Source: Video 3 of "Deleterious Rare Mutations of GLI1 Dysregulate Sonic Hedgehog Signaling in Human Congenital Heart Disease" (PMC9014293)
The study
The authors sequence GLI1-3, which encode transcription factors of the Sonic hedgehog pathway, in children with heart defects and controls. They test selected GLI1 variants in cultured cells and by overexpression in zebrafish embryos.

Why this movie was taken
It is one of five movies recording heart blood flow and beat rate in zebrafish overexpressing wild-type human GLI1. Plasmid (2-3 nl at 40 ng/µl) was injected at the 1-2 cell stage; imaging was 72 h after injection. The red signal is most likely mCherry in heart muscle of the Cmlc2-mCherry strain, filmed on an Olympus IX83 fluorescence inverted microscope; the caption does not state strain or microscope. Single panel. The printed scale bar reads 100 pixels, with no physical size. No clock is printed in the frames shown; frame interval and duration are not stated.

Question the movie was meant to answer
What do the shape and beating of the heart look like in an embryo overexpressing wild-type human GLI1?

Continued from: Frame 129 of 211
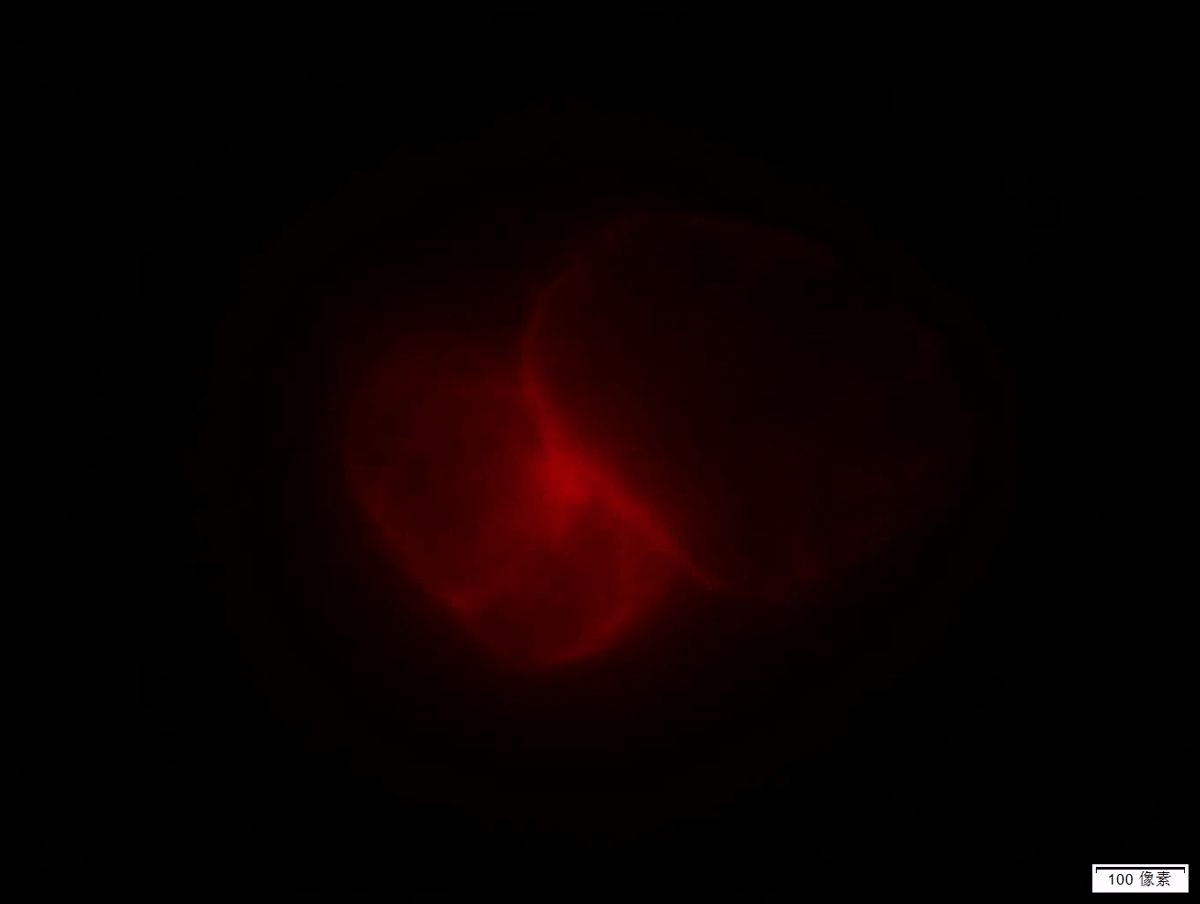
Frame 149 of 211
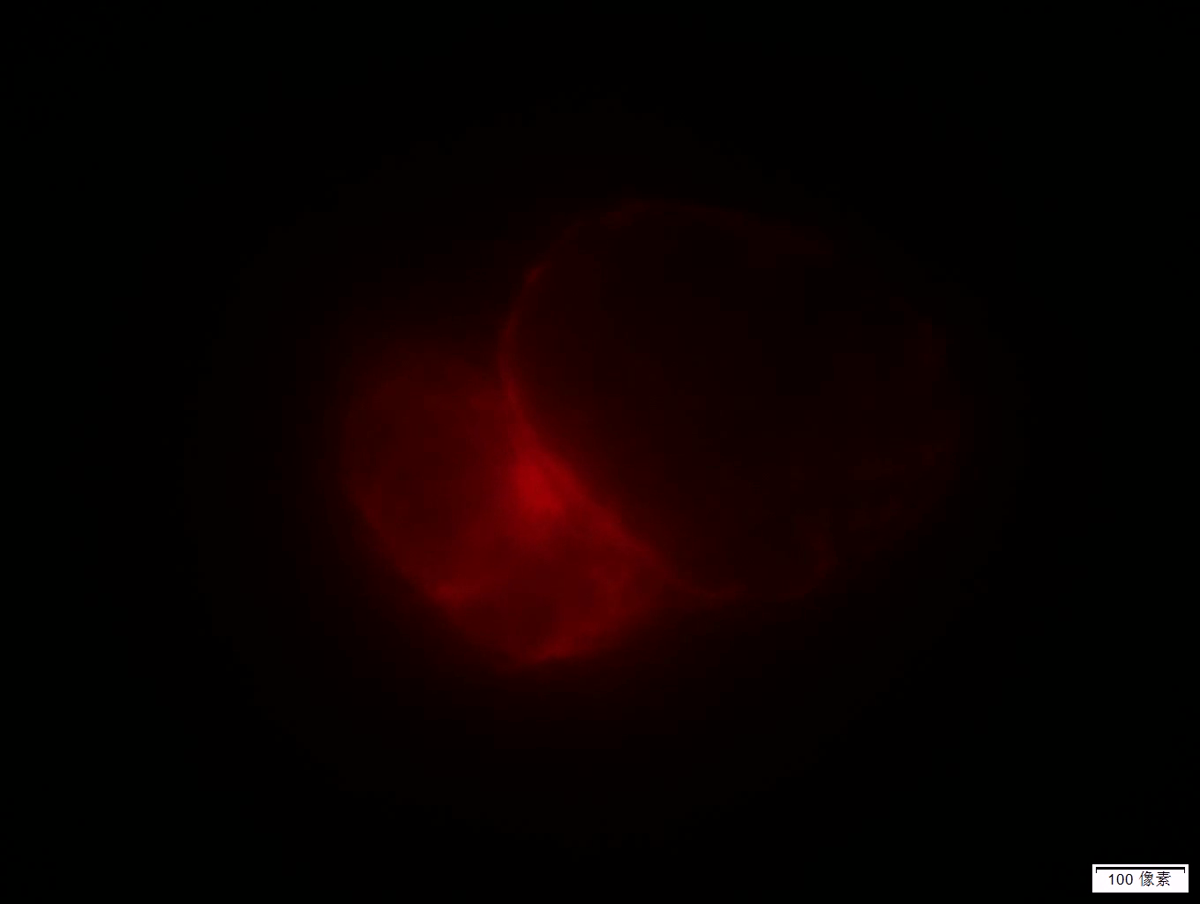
The ventricle ejects early in this interval, then rests mostly empty while the atrium waits full. The ventricle is round at 129, is drawing in by 133 and is small and streaked by 134, as the atrial wall follows into the vacated space. The atrium has regained its outline by about the same time, so its refilling overlaps ventricular systole.

The ventricle then recoils slightly until about 140. Its paler and streaked lobes soften together, which fits one chamber relaxing.

At frame 143 the whole heart shifts slightly for a single frame and returns. The atrium neither shrinks nor brightens, so this is probably a small twitch of the embryo rather than an early or failed beat.

No new atrial contraction appears through 149, 22 frames after the last onset at 127. Since the previous cycle lasted 19 frames, beat spacing is mildly variable; this is not yet long enough to call a dropped beat.

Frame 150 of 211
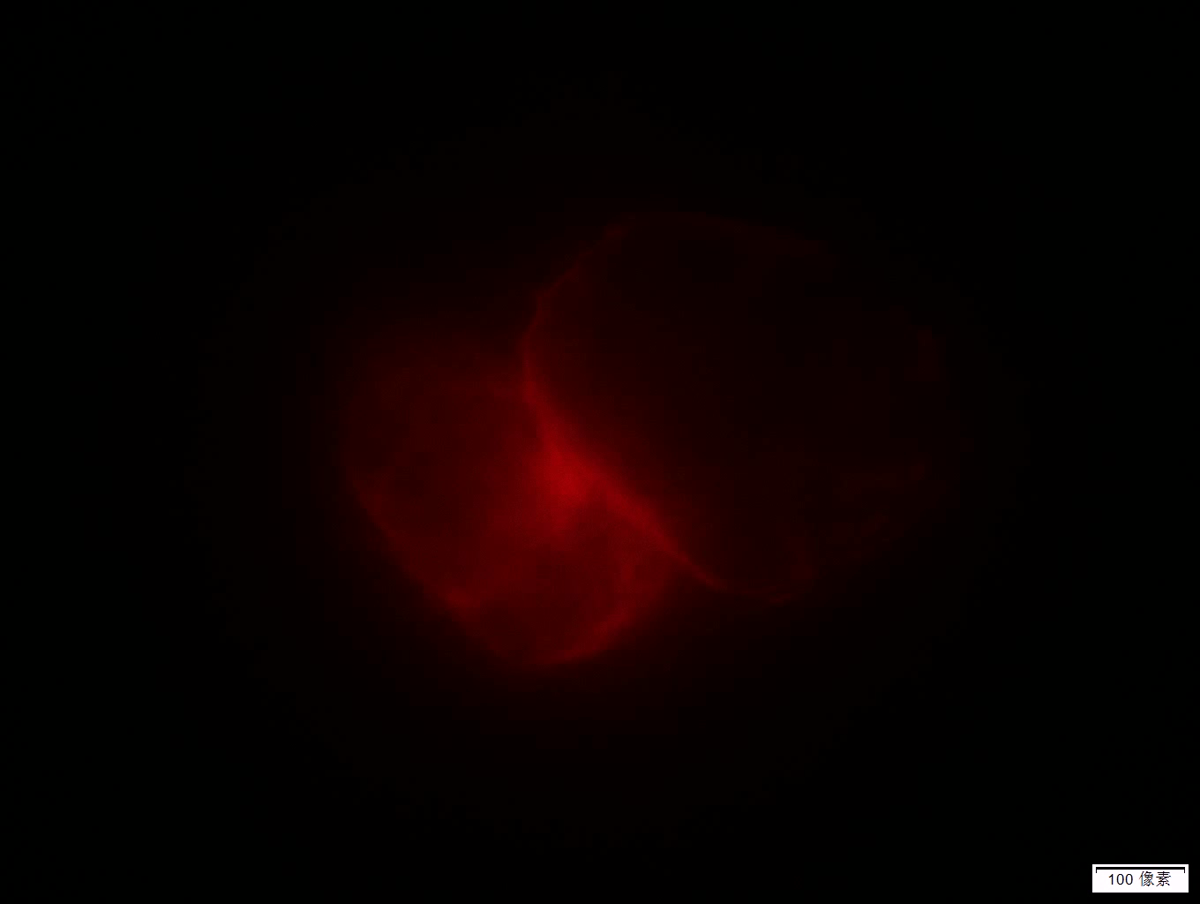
The atrium contracts again and the ventricle fills, ending the rest. The atrial outline shrinks by about 12 percent, its top and bottom draw in and its signal brightens, while the ventricle broadens toward it. The ventricular lumen darkens inside a smoother curve of muscle, and the bright junction is carried toward the atrium. The ventricle's outer edge moves much less.

Both halves of the exchange are visible here: one chamber gets smaller as its neighbour gets larger. Slow recoil should have stretched the ventricle during the long pause, so this expansion is best explained by blood driven across the canal by atrial muscle, although the blood is not seen.

The file holds one image for frames 150-152, so this step may hide up to three frames, and the ventricle already looks close to full. Atrial onset falls about 23 frames after the last at 127, a modestly longer cycle than the 19 before it and not a dropped beat.

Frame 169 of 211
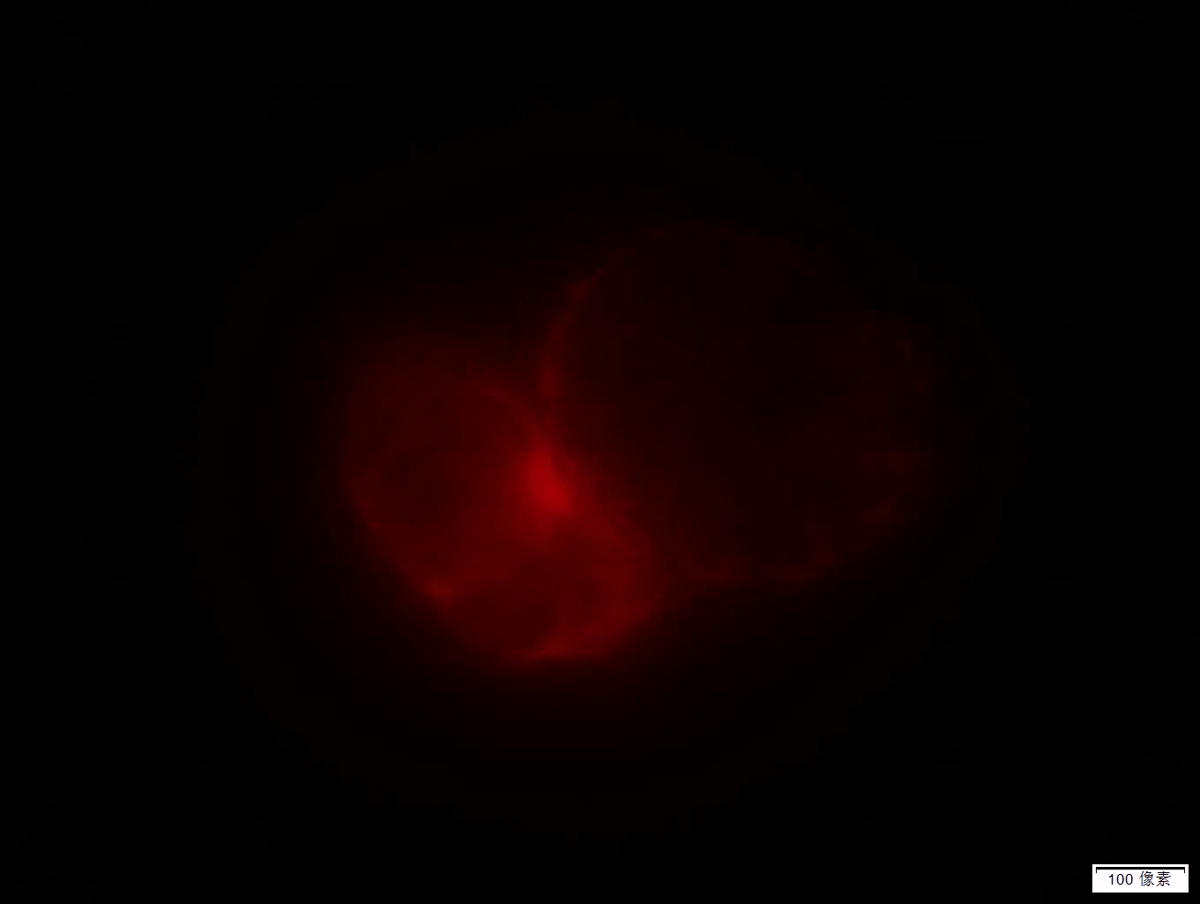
The ventricle ejects and rests, and the atrium then fires the next beat. The ventricle is broad at 153, narrows through 156 and is small and streaked by 157-158. Over these frames the atrium regains its full outline and its wall presses into the vacated space. Both chambers then hold nearly still through 168.

At 169 the atrium contracts. Its outline falls by about 14 percent in one step, it becomes rounder as its top and bottom draw in, and its thin wall brightens. An inward pull on every visible side is muscle shortening in the chamber itself rather than a body twitch moving it. The ventricle has only begun to fill: its lumen darkens and broadens slightly, while the junction has barely shifted.

As the atrium withdraws, it uncovers the paler ventricular lobe, whose curved wall becomes clear, and the oblique bright band fades. That band is therefore probably atrial wall and ventricular base seen overlapping. This cycle lasted about 19 frames, shorter than the 23 before it.

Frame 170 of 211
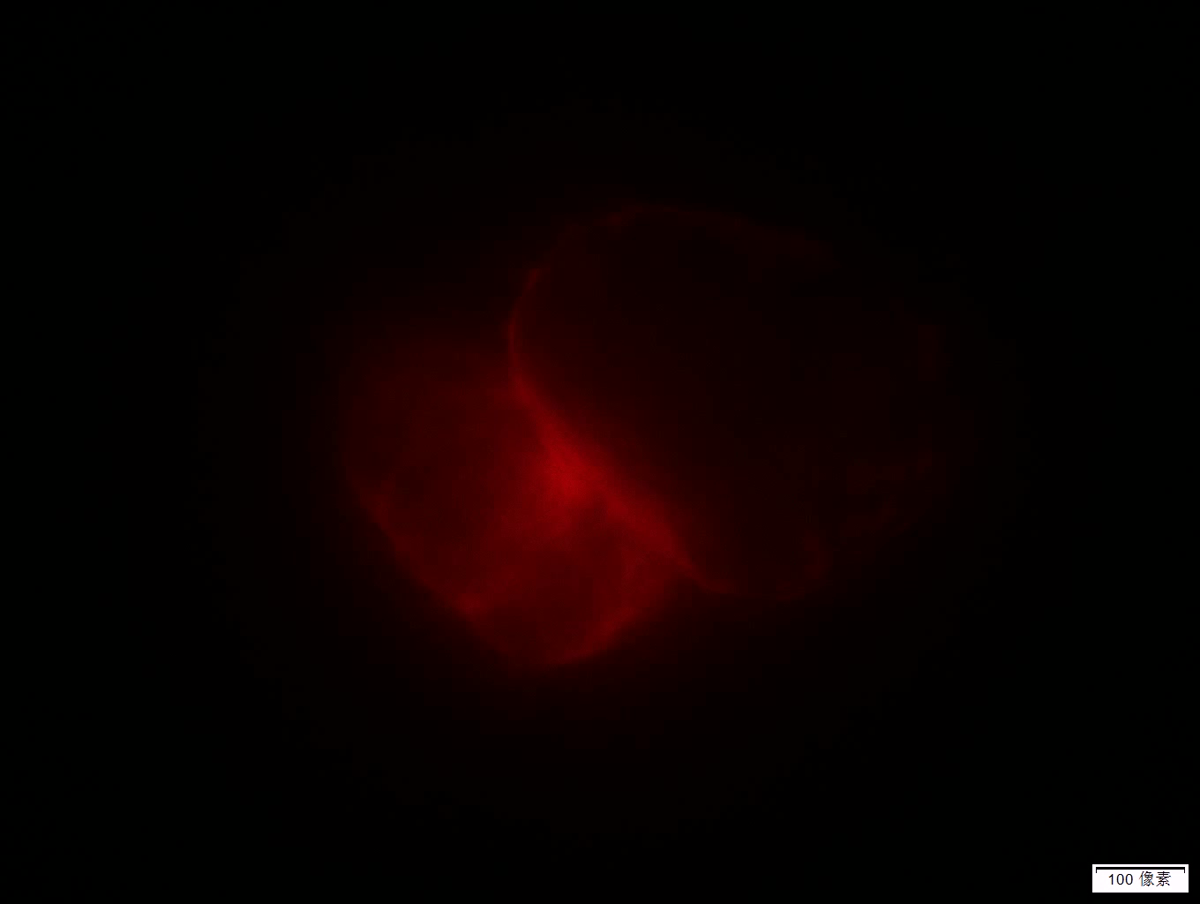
The atrium relaxes while the ventricle becomes full. The atrial wall facing the ventricle springs most of the way back, its top and bottom ease outward and its signal dims, as released muscle is stretched by venous inflow. The ventricle is now broad with a dark lumen and a smooth wall, and the junction has been carried well toward the atrium, so blood has probably crossed the canal.

Atrial relaxation thus begins before ventricular ejection is visible, leaving a short phase when the ventricle is full and not yet shortening. Conduction delay at the canal would produce this.

The oblique bright band returns where the atrial wall again overlaps the ventricular base, and the paler lobe loses its clear outline under that overlap. The image is held for frames 170-172 and probably belongs to the last of them, so this step spans about three frames and the recoil is slower than it appears.

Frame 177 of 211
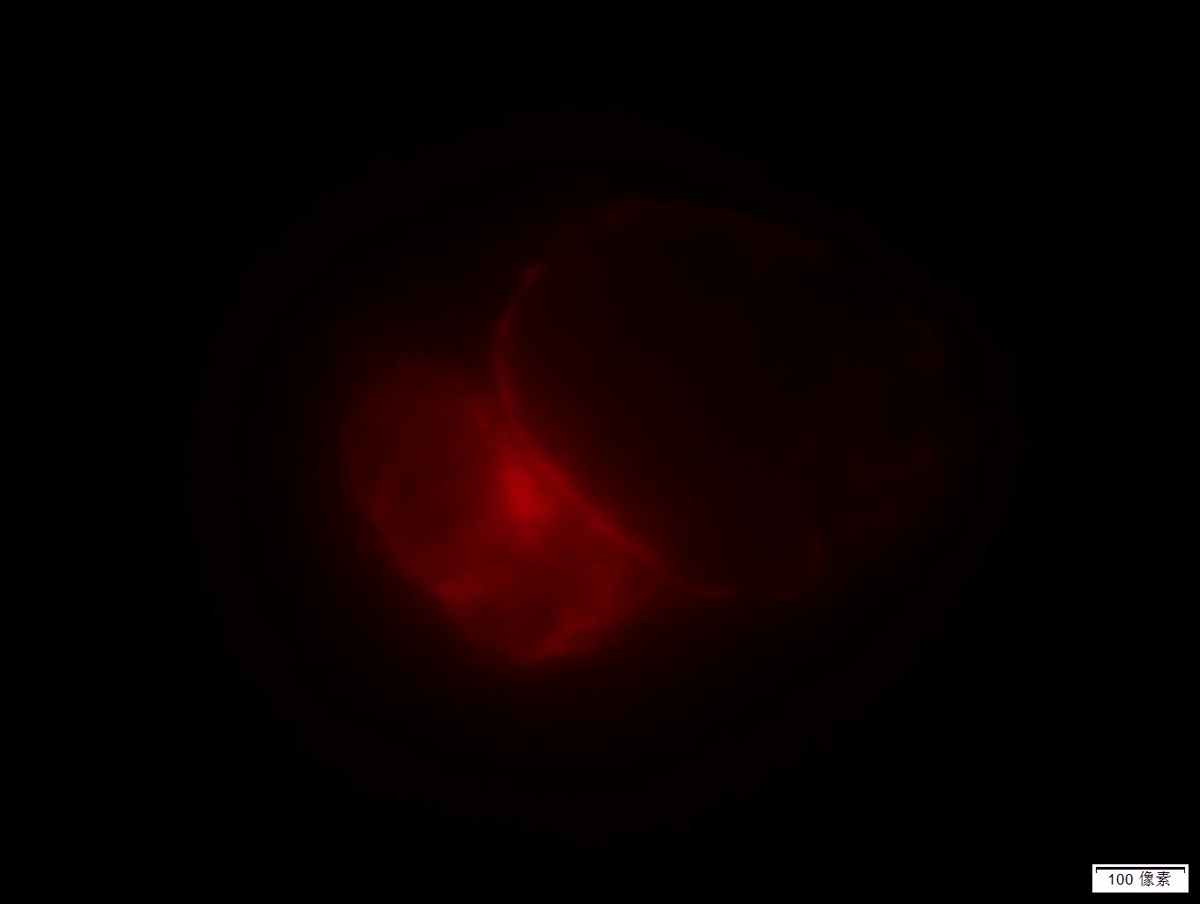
The ventricle ejects, completing the beat that the atrium began at 169. Its lumen is broad through 172, narrows through 175, and is small with a thick, streaked wall by 176-177. The largest step is from 175 to 176, so ventricular shortening starts gently and ends fast. The atrioventricular junction moves away from the atrium and becomes compact as the muscle around it packs together.

The atrium refills over the same frames. Its outline grows by roughly a tenth and its wall bulges into the space the ventricle vacates, which also keeps the total volume of the heart from changing as much as either chamber. Ventricular systole may help by drawing the canal away from the atrium and lowering its pressure, though leakage back across the canal would enlarge the atrium too.

Both ventricular lobes tighten together, as parts of one chamber should. The previous ejection ended about 19 frames earlier, matching the gap between the two atrial contractions.

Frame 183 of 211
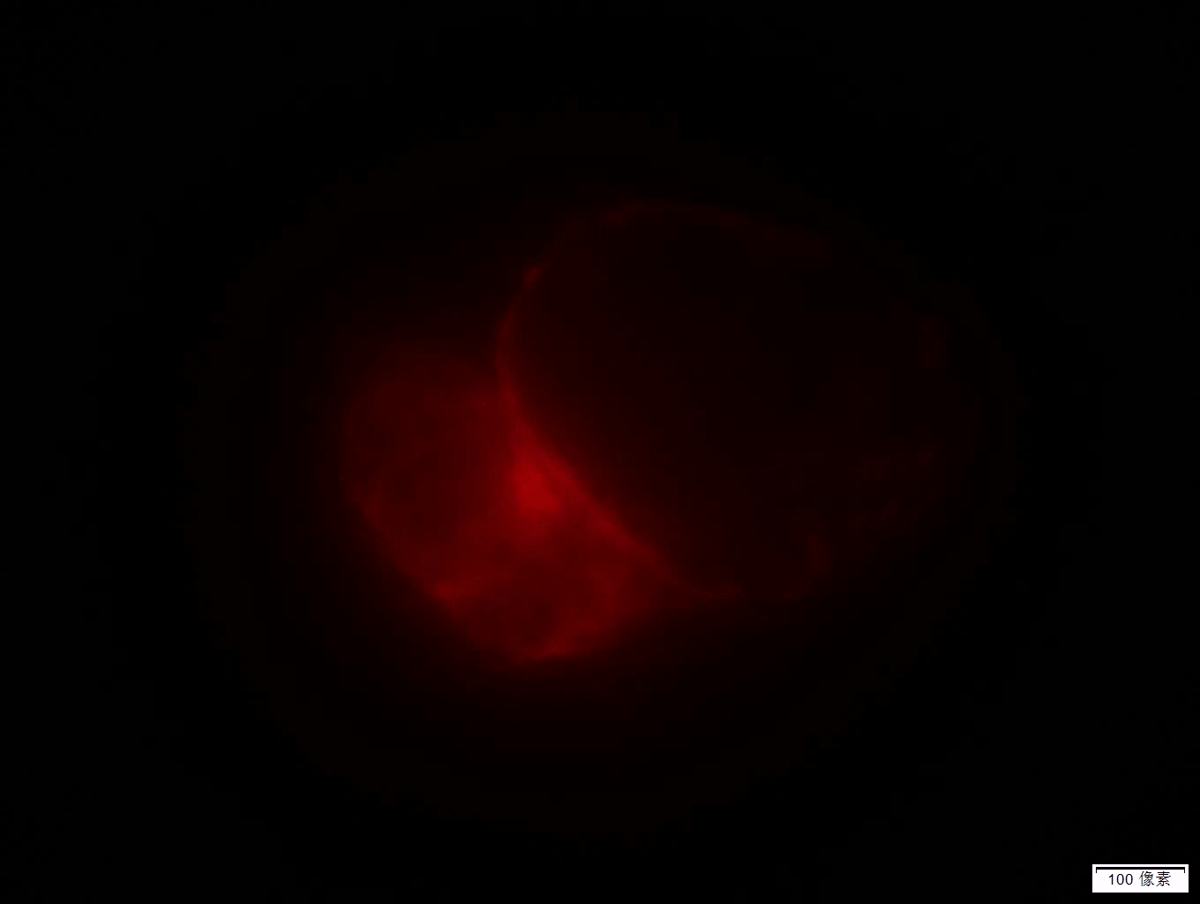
The ventricle relaxes and recoils slowly while the atrium stays full. Over these six frames the atrioventricular junction eases back toward the atrium and the atrial wall gives way slightly. Both ventricular lobes dim a little, the paler one more clearly, as its rim spreads outward and its streaks soften. There is no sudden rounding.

Cardiomyocytes losing calcium and tension would behave this way: the wall springs back a little and takes in some blood passively. Because the two lobes change together, the spreading rim of the paler lobe is better read as part of ventricular diastole than as filling of a separate chamber.

The ventricle regains only a small part of the width it had before ejection. Passive filling is therefore limited here, perhaps because the wall is stiff or because the enlarged atrium holds blood at low pressure; the movie cannot separate these.

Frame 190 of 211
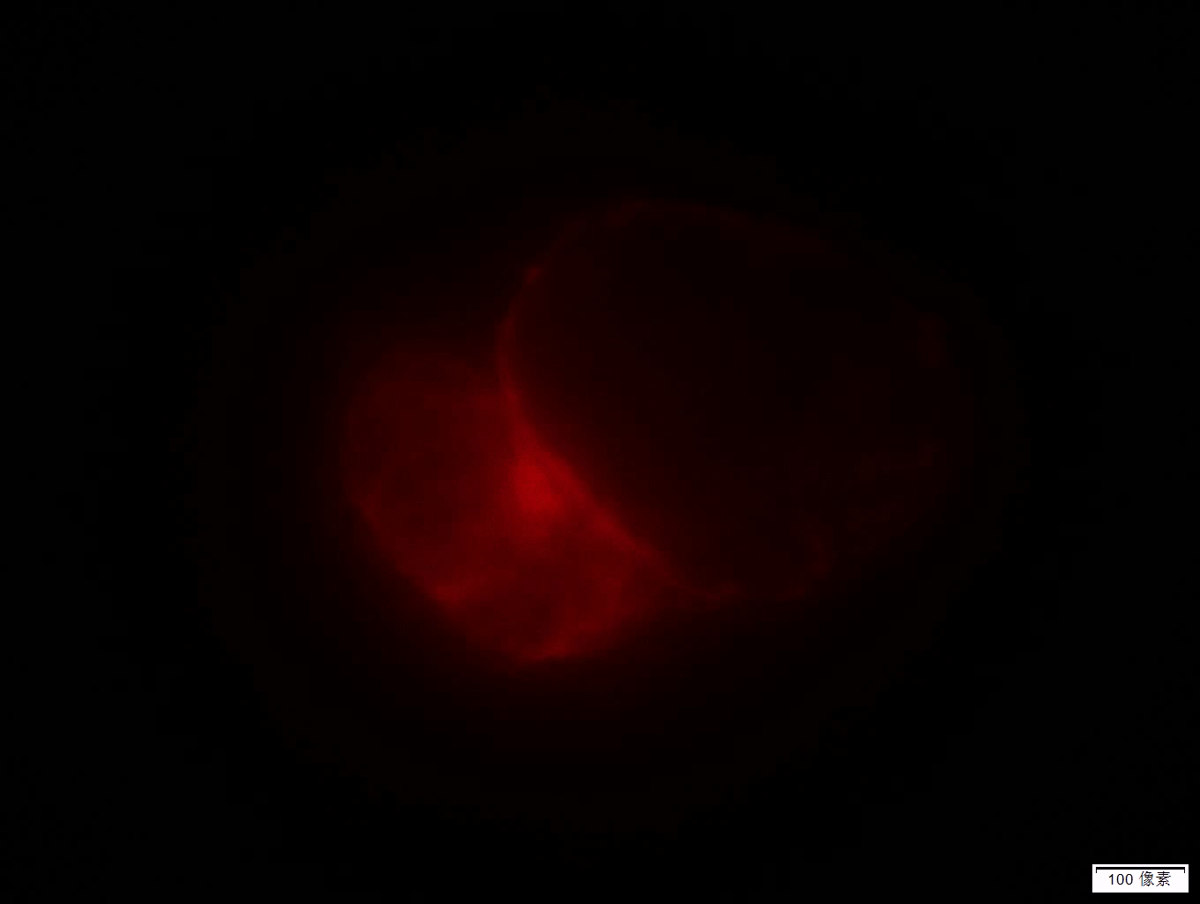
The heart stays in diastole, with both chambers holding almost the same size and shape from 183 to 190. The ventricle's slow recoil has levelled off, leaving it small and streaked, while the atrium keeps its full, smooth outline. The pressure difference across the canal is probably too small to move much blood until the atrium contracts.

Cardiomyocyte calcium is probably low while the inflow pacemaker cells approach their next discharge, which this reporter cannot show.

The ventricle has now stayed small for about 13 frames, somewhat longer than the roughly 11 frames before the atrial contraction at 169. The variation lies mainly in this resting phase, so it more likely comes from the timing of pacemaker firing than from slower contraction. There is no sign of a dropped beat, and 21 frames have passed since the last atrial onset.

